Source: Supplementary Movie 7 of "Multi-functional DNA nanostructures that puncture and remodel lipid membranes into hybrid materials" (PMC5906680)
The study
The authors build small DNA nanopores (six linked DNA duplexes around a channel, about 9 nm high and 5 nm wide) and use single-molecule fluorescence microscopy to ask how they bind to, move in and interact with lipid bilayers. No cells are filmed: the sample is an artificial DOPC bilayer resting on a polyethylene glycol cushion on glass.

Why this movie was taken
To follow individual pores with three cholesterol anchors (NP-3C) shortly after they were added at 5 pM. Each pore is designed to carry one Alexa Fluor 647 dye, shown in white; a spot may hold one pore or several. The lipid is not labelled. Red lines are an overlay of computed tracks of pores, not a second dye. Single panel, TIRF microscopy, acquired at 91 frames per second. The printed clock runs from 0 to 3 s; the file has 91 frames, so it may not include every acquired frame. Scale bar 2 µm.

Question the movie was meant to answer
How do individual pores move on this membrane, and is their motion the same everywhere in the field?

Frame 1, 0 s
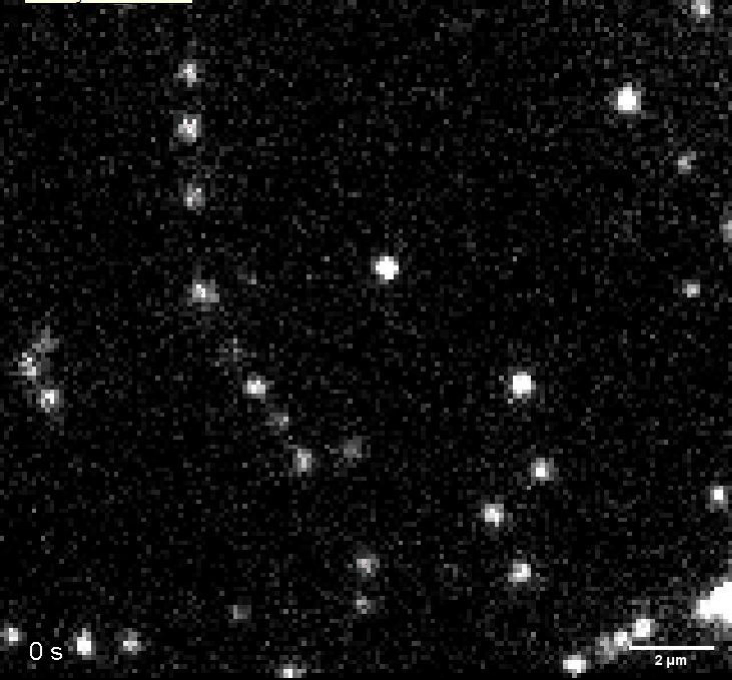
Each DNA nanopore is a bundle of six duplexes that, being hydrophilic and negatively charged, would not enter a lipid bilayer unaided. Its three cholesterols partition into the DOPC and tether it, either lying on the surface or spanning the membrane, states this image cannot tell apart. DOPC is fluid at room temperature and the PEG cushion holds it off the glass, so a tethered pore should be carried by thermal diffusion, with no motor or energy source. Tracking tests whether that motion is free and alike everywhere, or is slowed, confined or guided in places.

At 5 pM, pores have already bound sparsely enough to resolve singly, as a few dozen separate Alexa 647 spots. They differ in brightness: the dim ones may be single pores, the brightest probably several together, and the saturated mass at the right edge a large aggregate or lipid deposit. Their placement does not look random. Many spots line up along a curved path roughly 10 µm long on the left, and a shorter row lies near the aggregate, while others sit isolated. The rows could follow an edge, defect or fold in the bilayer, but the lipid is unlabelled, so this is a guess. Tracks have barely begun, so mobility is still unknown.

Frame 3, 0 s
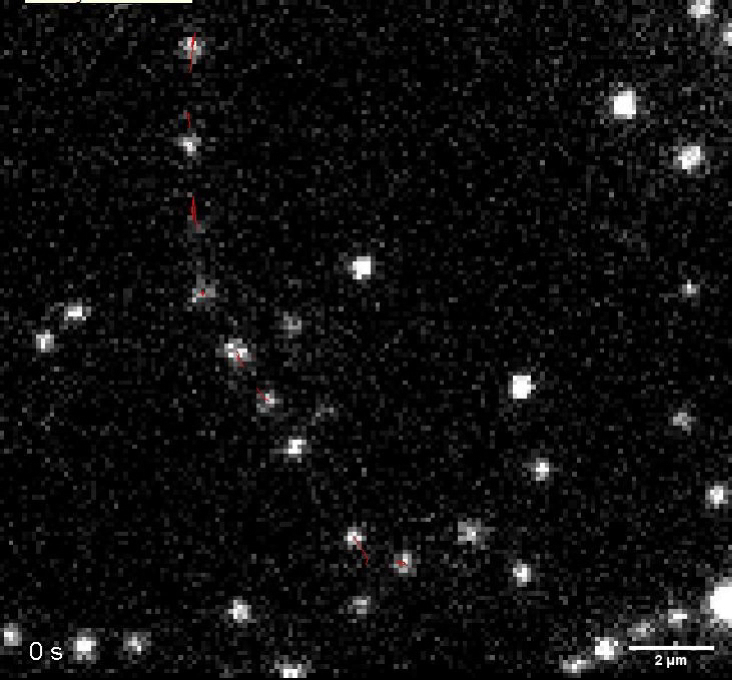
Pores in the long curved row move, and their steps follow the row rather than spreading equally in all directions. In the straight upper part, three pores step several tenths of a micrometre lengthwise with almost no sideways shift. Lower down, where the row bends, the steps tilt with it. The top pore jumps outward and slips partly back, while the third moves the opposite way, so this is not a shared flow or stage drift. It looks like thermal diffusion restricted to a narrow lane, which strengthens the guess of a linear feature in the bilayer, still unseen.

Elsewhere motion differs. Several isolated spots, both bright and dim, scarcely move, probably pinned where the bilayer or pore touches the glass. Others wander off the row, including a bright central spot that jumps about half a micrometre, so brightness alone does not predict mobility. The tracks drawn so far cover only pores on or close to this row, so they do not sample the whole membrane.

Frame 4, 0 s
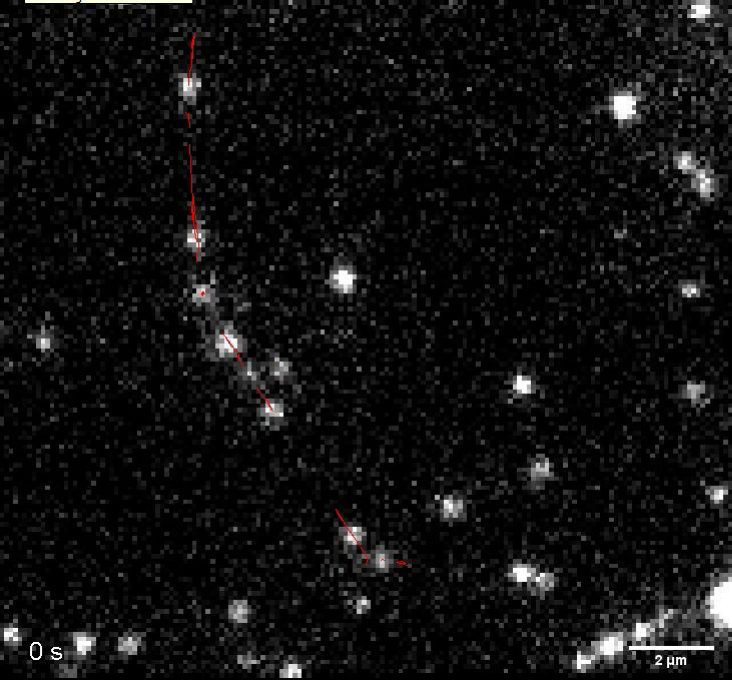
The pores in the curved row keep diffusing along a nearly one-dimensional path, now far enough to separate lengthwise from sideways motion. The top pore travels about 0.9 µm along the row with almost no lateral shift. Farther down, a track spans nearly 3 µm but stays within a narrow lane, although two pores lay in this stretch before and only one is clear now, so identities may have been swapped. Past the bend, tracks run obliquely, and one pore has explored over 1 µm and turned back. Such reversals fit thermal motion restricted by a linear feature in the bilayer. Inside the same row, one pore stays put, probably stuck at a local obstacle, so the lane itself is not uniform.

Off the row, the bright central spot shifts another 0.5 µm while two similarly bright spots stay still. On the upper right, one spot now resolves as two: either a pair drifting apart or a newcomer. Some untracked spots vanished, by bleaching, blinking, detachment or moving away.

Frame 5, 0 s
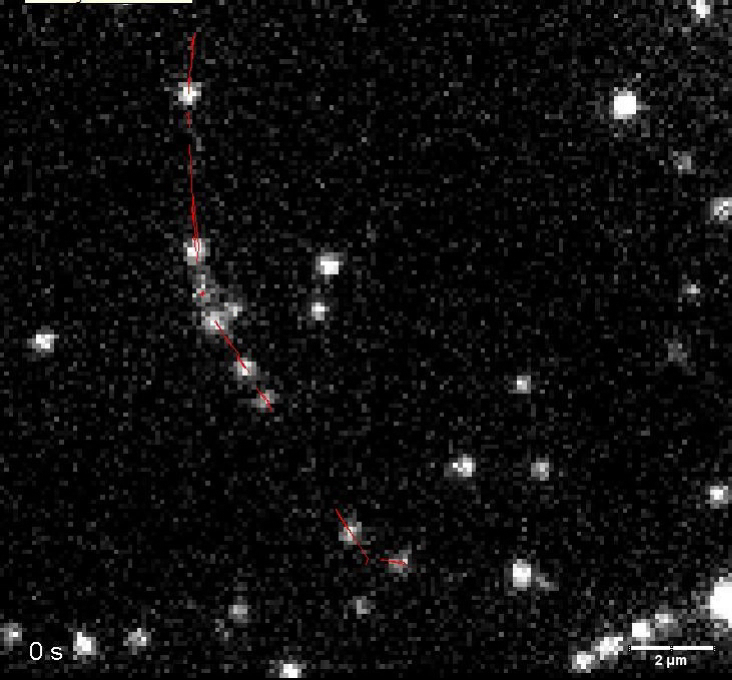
Pores in the curved row keep diffusing lengthwise within their lane. The second pore in the row steps about 0.3 µm toward the bend, three past the bend shift back up the slant by up to about 0.6 µm if identities held, and one at the far end slides about 0.4 µm nearly sideways. Motion thus turns with the row, as expected if a local membrane feature sets its direction. The stuck pore inside the row still has not moved.

Off the row, displacements take varied directions. The bright central spot moves another 0.5 µm, and two spots farther right appear to shift about 1 µm, assuming they are the same pores, while several others stay fixed. The upper-right pair now separates from about 0.7 to 1.4 µm, one member staying while the other moves away, so they are not bound together. Two wandering pores on the open side of the lane probably account for the new spots here: one now lies about 1 µm from the central spot, and another only about 0.4 µm outside the lane just past the bend. The first could also be a pore released from the central spot.

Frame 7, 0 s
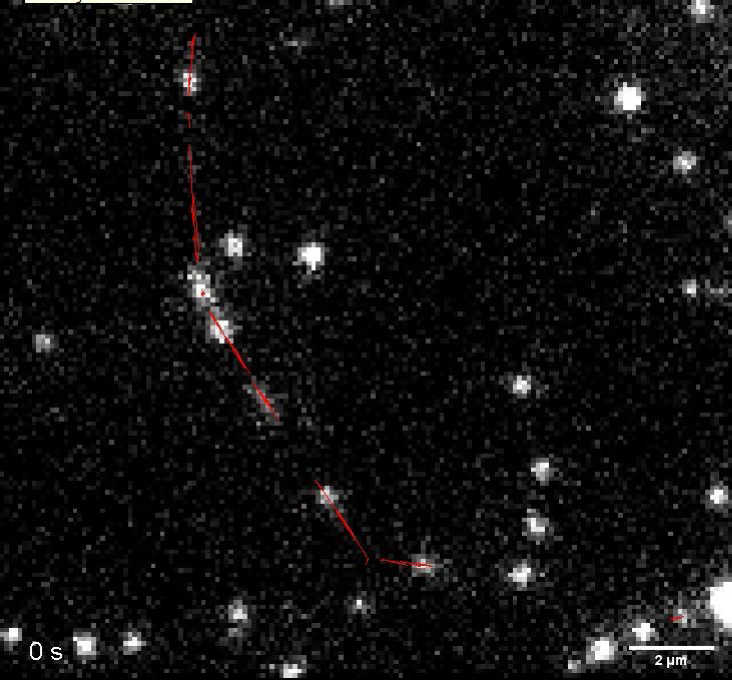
Diffusion along narrow lanes now appears in a second place. In the short row beside the aggregate, the first track there runs about 0.3 µm along the row, and neighbouring pores shift in the same line, hinting at another linear membrane feature.

In the curved row, pores again move in opposing directions: the top one backs up about 0.3 µm, the pore past the bend advances about 1 µm up its slant, mostly in the second step, and the far-end pore slides about 0.6 µm the other way. One dim pore appears smeared lengthwise, as if it diffused along the lane within a single exposure. The stuck pore stays put, but neighbours crowd it. The pore that lay just outside the lane is no longer resolved there, so it may have entered, blinked or moved off, and the crowd hides which.

Off the row, a spot right of centre probably covers about 1.5 then 0.8 µm, turning between steps, so its path is not restricted to a lane, while neighbours remain fixed. The central spot and its neighbour nearly merge. A spot then lies 1.8 µm from the central one and close to the lane: either the neighbour, which would argue against stable binding, or the pore lost beside the lane.

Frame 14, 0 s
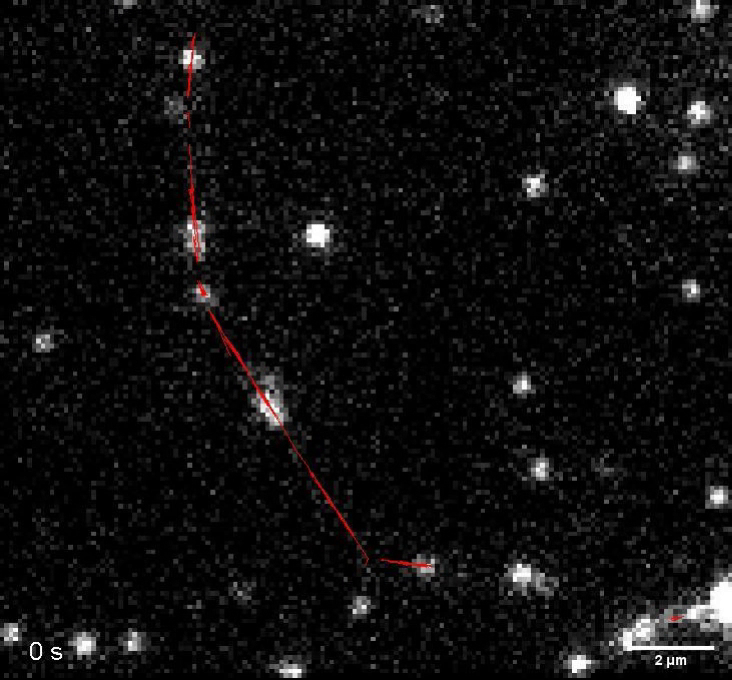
The curved row acts as one continuous lane. The pore past the bend drifts a little, then runs about 2.7 µm up the slant in a few steps of up to roughly 1.2 µm, closing the gap between two tracks and ending unresolved from the pore ahead. Their merged, elongated spot shows proximity, not binding. The top pore goes back and forth over about 0.9 µm without leaving the line, again as thermal diffusion would.

The stuck pore now stands alone and has barely shifted, so crowding did not create its immobility. Tracks on either side stop near it, so it, or whatever holds it, may block passage, though swapped identities could hide a crossing.

Off the row, one spot on the right probably takes steps of about 0.6, 1.2 and 1.1 µm while several neighbours stay fixed. The bright central spot only jitters within about half a micrometre, so it looks slow or locally confined. Its former neighbour nears the lane and is then lost; dim spots later appear on the far side, but crossing is unproven.

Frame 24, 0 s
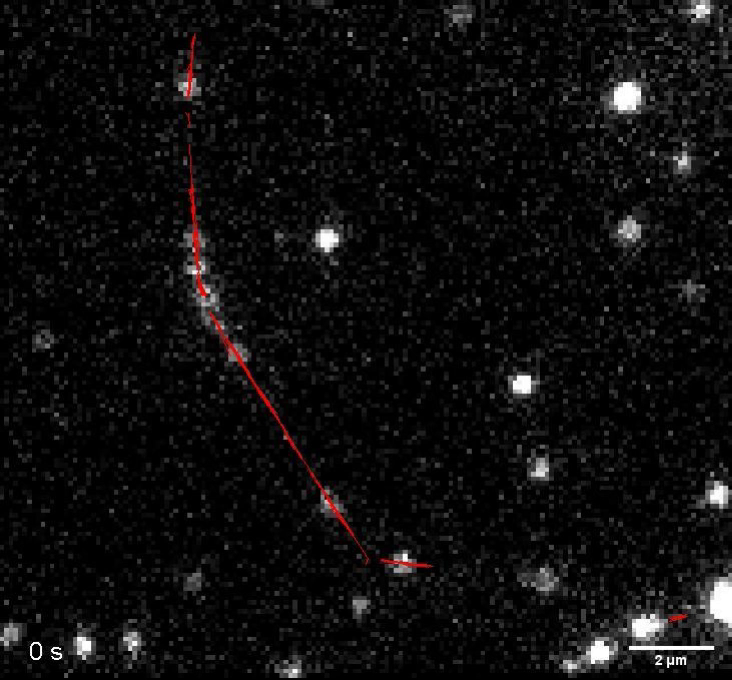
The two pores that had merged below the bend separate, confirming that they met by diffusion and did not bind. One stays in the upper slant. The other, if identities held, moves over 3 µm down it, in steps of at most about 1.2 µm from one frame to the next, and then turns back. They end about 4 µm apart, still in the lane. The far-end pore slides about 0.9 µm toward this stretch, then partly back.

Pores from above repeatedly reach the stuck pore, merging with it and separating again, so the track gap on that side has closed. A crossing would be hidden by overlap, so a barrier there remains unproven. The top pore goes dark, then a spot reappears in the lane, by blinking or replacement.

Off the row, a pore on the right probably takes steps of up to about 1.9 µm in changing directions. The bright central spot makes one last shift of about 0.6 µm and then holds within 0.1 µm. One fixed spot regains the brightness it had at the start, which favours dye recovery over another pore joining; another, near the short row, abruptly dims.

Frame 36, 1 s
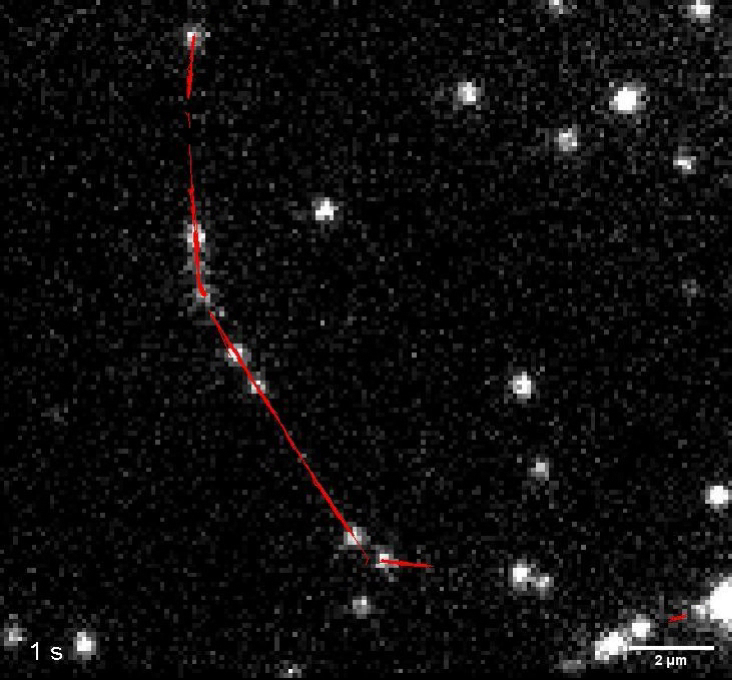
The pores are sampling two kinds of membrane at once. In the open bilayer to the right, two wandering spots move up to about 2 µm from one frame to the next and turn in varied directions, while a very bright spot nearby stays put, as expected for free two-dimensional diffusion beside a pinned object. The bright central spot holds still for most of the interval, then moves about 0.7 µm in two steps, so its arrest is reversible and my earlier idea of local confinement is weakened.

In the curved lane motion remains lengthwise. The top pore runs about 1.3 µm outward, and two pores in the upper slant meet and separate again. Three spots now resolve beyond the stuck pore. Three have resolved there before, whenever the two in the upper slant did not overlap, and up to two can still be made out above it, so no pore need have slipped past. The lowest slant pore and the far-end pore approach the corner from opposite sides.

An immobile spot off the far end, which had flickered faintly at the same place before, brightens, as a recovering dye would. Two fixed spots on the outer side of the lane go dark abruptly within about a frame of each other, probably by bleaching or detachment.

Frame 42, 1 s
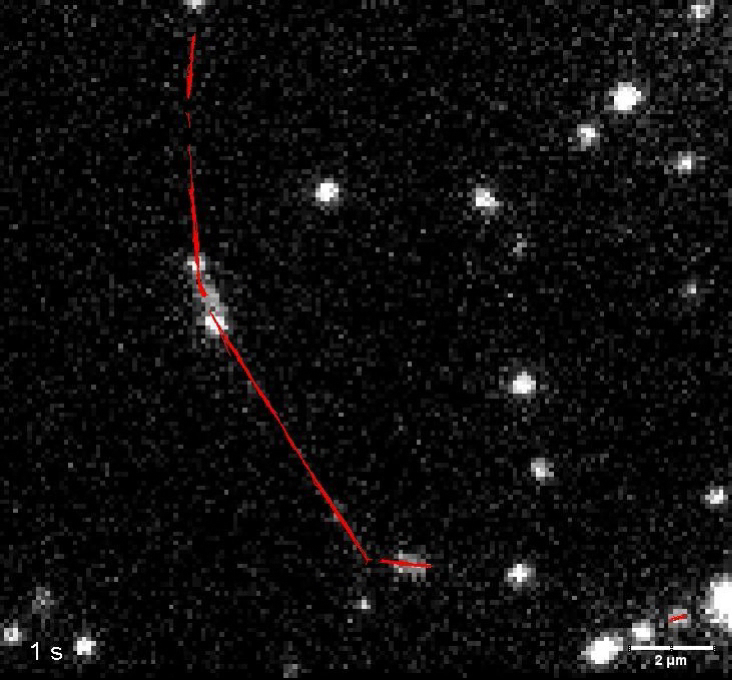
Pores in the curved lane keep diffusing lengthwise, and they now bunch around the stuck pore without passing it visibly. From above, one pore first climbs about 1 µm, then drops roughly 1.9 µm to its edge. From below, two pores spread down the slant, seem to overlap in one brighter spot, then move about 1.7 µm up beside it. The slant is left nearly empty. A barrier remains possible, but random gathering would look the same.

The top pore leaves the field and a spot reappears at its edge, so the lane continues beyond the drawn track. At the corner, the far-end pore goes dark, the lowest slant pore reaches the turn, and a lengthwise-blurred spot then appears past it. That pore probably turned the corner, though the first could have reappeared.

In the open bilayer, two pores turn freely, with steps up to about 2 µm; their identities may have swapped. The central spot shifts about 0.4 µm, then rests. One of two adjacent spots near the short row vanishes, by bleaching, blinking or detachment.

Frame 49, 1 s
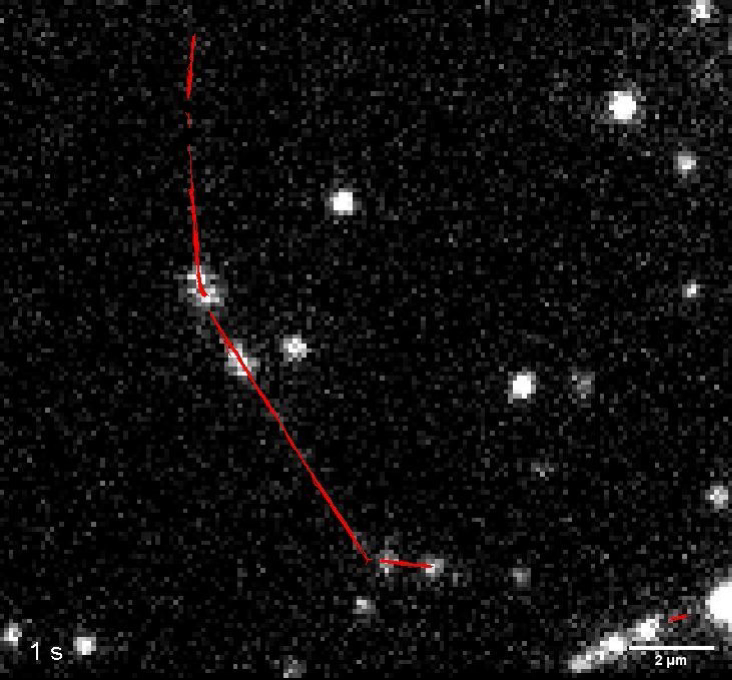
A freely diffusing pore in the open bilayer now approaches the curved lane. If identity held, it covers nearly 6 µm net in turning steps of about 0.5-1.9 µm, comes within roughly 1 µm of the lane, then steps back, with no entry yet. A dimmer pore farther right also wanders, ending about 3.6 µm away, while the bright central spot shifts only about 0.4 µm and several spots stay fixed.

Inside the lane, at least two pores below the stuck one spread to almost 2 µm apart, then draw together again about 2 µm down the slant: diffusion, not lasting attachment. Past the corner, two pores are visible together, supporting the earlier turn around the bend by one of them.

Beside the aggregate, a compact bright spot stretches and resolves into several spots lined up along the short row. It was probably several pores spreading lengthwise, which strengthens the case for a second lane. Two fixed spots flicker in place, probably by dye blinking rather than detachment.

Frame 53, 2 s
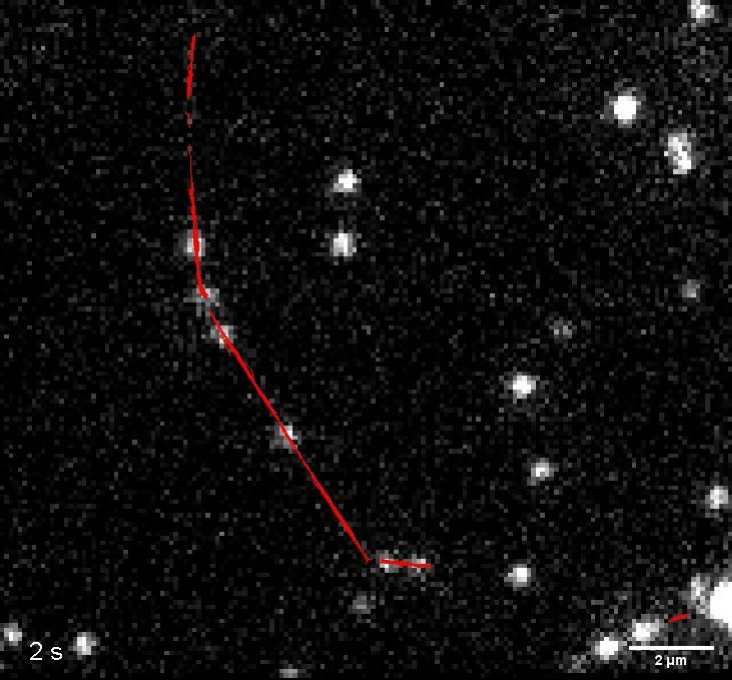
A freely diffusing pore that had neared the curved lane now turns away without entering, so coming within about 1 µm does not ensure capture. If identity held, it steps 0.9 µm, then 2.3, 0.5 and 1.4 µm in changing directions, ending 1.5 µm from the bright central spot, which creeps only about 0.5 µm.

Inside the lane, encounters come apart. A pore overlapping the stuck one resolves about 1.2 µm above it while the stuck pore holds still. The merged pair on the slant separates and, after drawing in to about 1.6 µm, ends about 2.8 µm apart. The two pores past the corner overlap and resolve again. All this spreading stays lengthwise, so restriction to the lane does not imply binding between pores.

In the open bilayer, another mobile pore, newly landed or recovered from a dark state, turns through steps above 1 µm and ends beside a fixed spot; proximity alone does not show binding. Two dim fixed spots brighten in place, supporting blinking over detachment. Short-row spots regroup lengthwise again.

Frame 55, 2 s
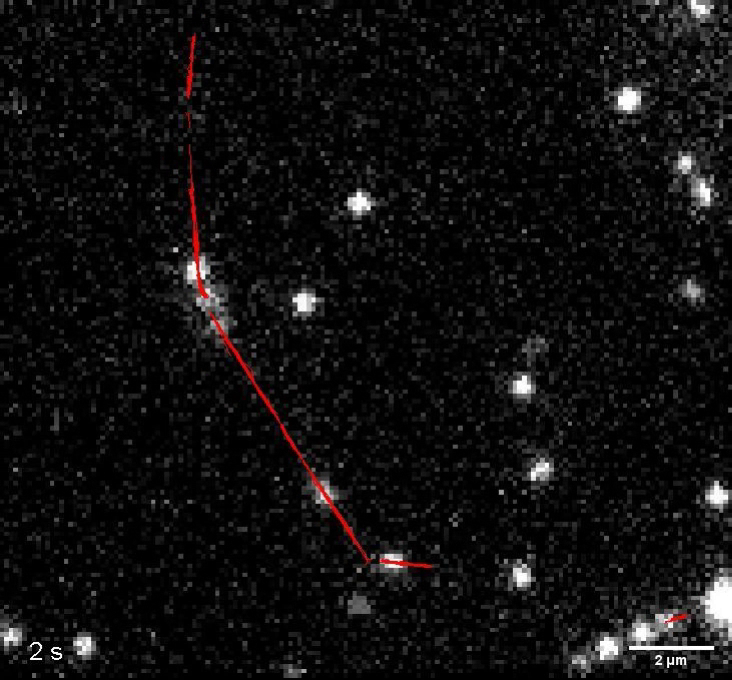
Diffusion pulls the pores apart in the open bilayer while lane pores move along theirs. Of the two pores near the centre, one drifts about 0.6 µm. The other, if identity held, takes a short step, then about 1.3 µm diagonally toward the curved lane, ending roughly 2 µm short of it. Their gap widens from 1.5 to 2.7 µm, so their proximity was not binding. Farther right, a dim, blurred pore shifts about 0.7 µm while a brighter one beside it stays fixed.

In the lane, the slant pore runs about 1.6 µm toward the corner, mostly in its first step, without leaving the line. The two pores past the corner close in until unresolved. One pore descends about 0.6 µm to the stuck pore while another approaches from below; all three remain distinguishable in one crowded streak, with no crossing visible.

On the upper right, an elongated spot resolves into two about 0.8 µm apart: probably two pores separating, not one elongated object.

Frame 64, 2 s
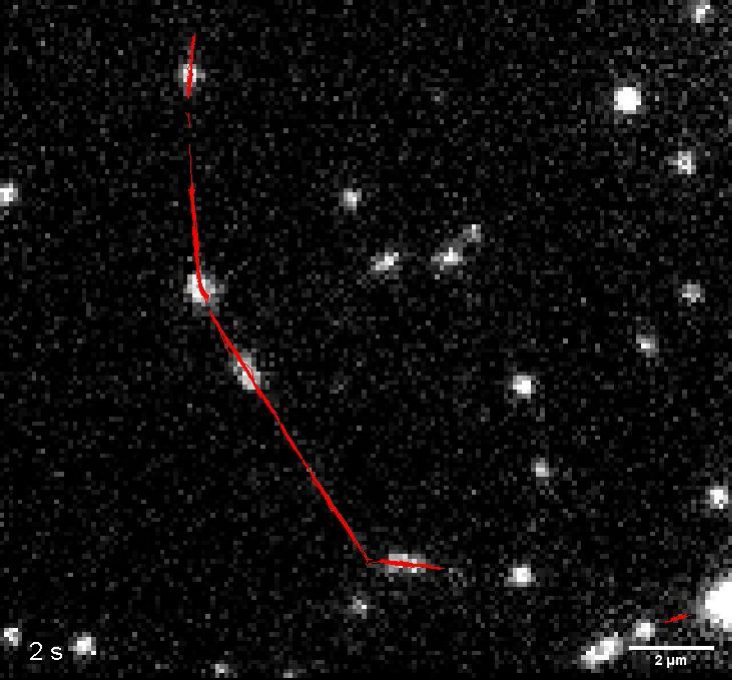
Diffusion brings two lane pores together from opposite sides. The upper one descends about 2.7 µm from beside the stuck pore, while the lower one drifts toward the corner and then runs back up the slant in steps of about 0.4-1.2 µm. They merge into one elongated spot, which shows proximity rather than binding. Above the stuck pore, two dim pores now resolve: one hovers within about 1 µm of it, while the other climbs until it is about 2.5 µm away and probably returns to overlap it, again without a visible crossing. A pore re-enters from the field edge and moves about 1.6 µm down the straight part, supporting a lane that extends beyond view.

In the open bilayer, the pore near the lane first steps about 1.2 µm to within roughly 0.8 µm of it, then backs off by about 0.7 and 1.4 µm, a second approach without capture. Dim, fast pores arrive from the right, possibly including one of the separated upper-right pair, and approach the bright central spot. That spot then abruptly dims: one dye among several may have bleached or blinked, or a pore may have left.

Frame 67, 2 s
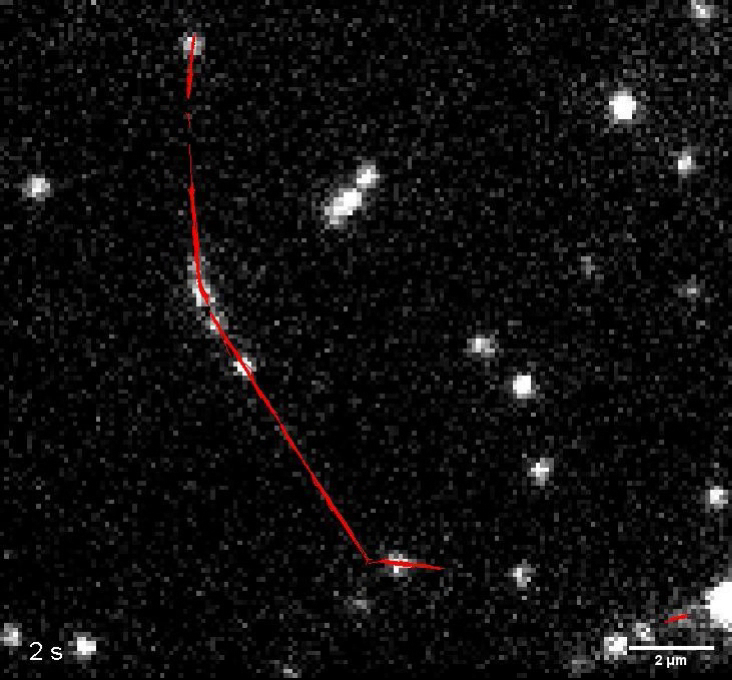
Free diffusion briefly gathers pores in the open bilayer. Two mobile ones, if identities held, turn through steps of about 0.6–2.3 µm and close in on the central spot, which hardly moves at first. All three are distinct about 1 µm apart before overlapping in a short oblique row. That row lies off any lane and formed from different directions, so I read it as an encounter, not binding. The central spot also brightens before the overlap, favouring blinking over a lost pore. Another pore probably travels about 4 µm past a fixed spot without stopping. Left of the lane, a pore moves inward from the field edge, so the membrane is fluid on both sides.

In the lane, the crowd at the stuck pore spreads into a dim lengthwise streak, while one pore remains clear on the slant; no crossing is visible. The pair past the corner resolves, then one member becomes hard to see. The top pore moves about 0.7 µm outward, then pauses.

